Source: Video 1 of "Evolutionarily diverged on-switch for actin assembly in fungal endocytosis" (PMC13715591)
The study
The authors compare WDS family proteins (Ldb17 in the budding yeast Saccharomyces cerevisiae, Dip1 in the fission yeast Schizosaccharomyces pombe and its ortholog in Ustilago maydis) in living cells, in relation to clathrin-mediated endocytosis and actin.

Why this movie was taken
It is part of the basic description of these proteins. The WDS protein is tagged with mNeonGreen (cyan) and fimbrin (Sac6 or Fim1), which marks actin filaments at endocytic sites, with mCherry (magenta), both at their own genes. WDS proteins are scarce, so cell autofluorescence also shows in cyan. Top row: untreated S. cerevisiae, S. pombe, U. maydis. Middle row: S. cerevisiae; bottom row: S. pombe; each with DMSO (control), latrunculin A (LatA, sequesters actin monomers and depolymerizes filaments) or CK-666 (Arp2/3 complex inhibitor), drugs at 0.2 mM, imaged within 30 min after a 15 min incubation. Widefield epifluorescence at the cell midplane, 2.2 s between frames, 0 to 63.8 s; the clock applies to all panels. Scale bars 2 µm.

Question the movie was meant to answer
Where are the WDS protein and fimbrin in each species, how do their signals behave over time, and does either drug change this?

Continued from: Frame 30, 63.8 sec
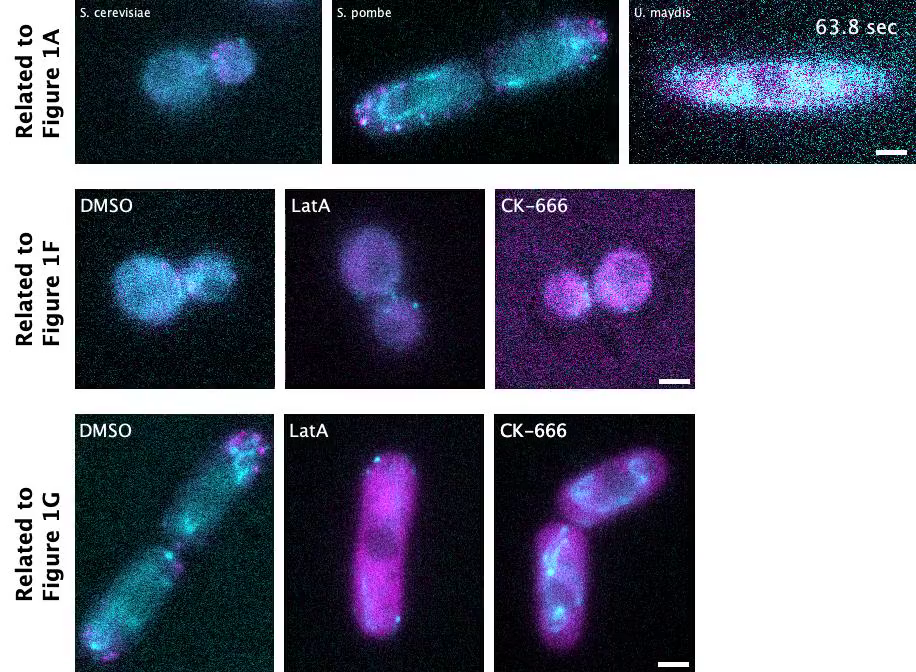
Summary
At clathrin-coated sites, Arp2/3 builds branched actin that helps bend the membrane inward; fimbrin reports the assembled network. In untreated and DMSO-treated *S. cerevisiae* and *S. pombe*, fimbrin patches cluster around the bud, neck or cell ends and stay bright for only about 4-9 s each. WDS spots use the same sites. Individual sites go from mainly WDS protein to fimbrin-rich: *S. pombe* flank spots (17.6-24.2 s), DMSO mother-cortex sites (4.4-13.2 s, 26.4-33.0 s) and the untreated bud (37.4-48.4 s). Across the cortex of all four control cells, WDS signal is on average followed by fimbrin 2-7 s later more than it is preceded by it. Some sites show no resolvable lead (35.2 s). *U. maydis* shows scattered patches early, then becomes too noisy.

Under LatA and CK-666, fimbrin is already diffuse at 0.0 s. Many Ldb17 spots beside the neck and Dip1 spots at LatA-treated *S. pombe* ends remain for tens of seconds, while others dim. One-frame fimbrin losses were channel dropouts.

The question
Mostly answered for the two yeasts. WDS proteins and fimbrin share cortical sites and turn over quickly, with WDS protein slightly early and often falling as fimbrin peaks. This agrees with earlier work in which Dip1 arrives 2-4 s before actin and starts to leave before its peak (PMC9168731). LatA disperses fimbrin but leaves Ldb17 and Dip1 at the cortex; CK-666 does the same to Ldb17. About 9-22% of WDS spots are still found in place 8.8 s later in control cells, against about 75% for Dip1 in LatA and 84% for Ldb17 in CK-666. So assembled actin appears unnecessary for cortical WDS localisation and probably promotes departure. Dip1 under CK-666 is obscured by internal signal. *U. maydis* shows patches without resolvable timing. One or two cells per condition, 2.2 s sampling, an unknown delay between channels, fading and single-plane imaging prevent reliable lifetimes or an exact lead.

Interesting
Ldb17 stays concentrated beside the neck under both drugs (0.0-61.6 s). Septins or other polarity cues may position sites without actin, or sites may be left over from before treatment. Moderate confidence; test by bleaching the spots in LatA, and by using septin mutants.

In LatA-treated *S. pombe*, a new Dip1 spot emerges at one end from about 13 s, sharpens by 24.2 s and lasts to the end, while that end's original tip spot fades by about 37 s. Dip1 may still be recruited and slowly lost without filaments, or sites may drift through focus. Low to moderate confidence; test with z-stacks and recovery after bleaching.

In CK-666-treated *S. pombe*, internal signal goes from round bodies (0.0 s) to diffuse (from about 4 s) to bright strands that appear in both cells at 39.6-44.0 s and spread by 63.8 s. Mitochondria may be moving into focus or becoming more autofluorescent under drug or light stress. Low confidence; use untagged cells, a mitochondrial marker, z-stacks and an inactive CK-666 analogue.

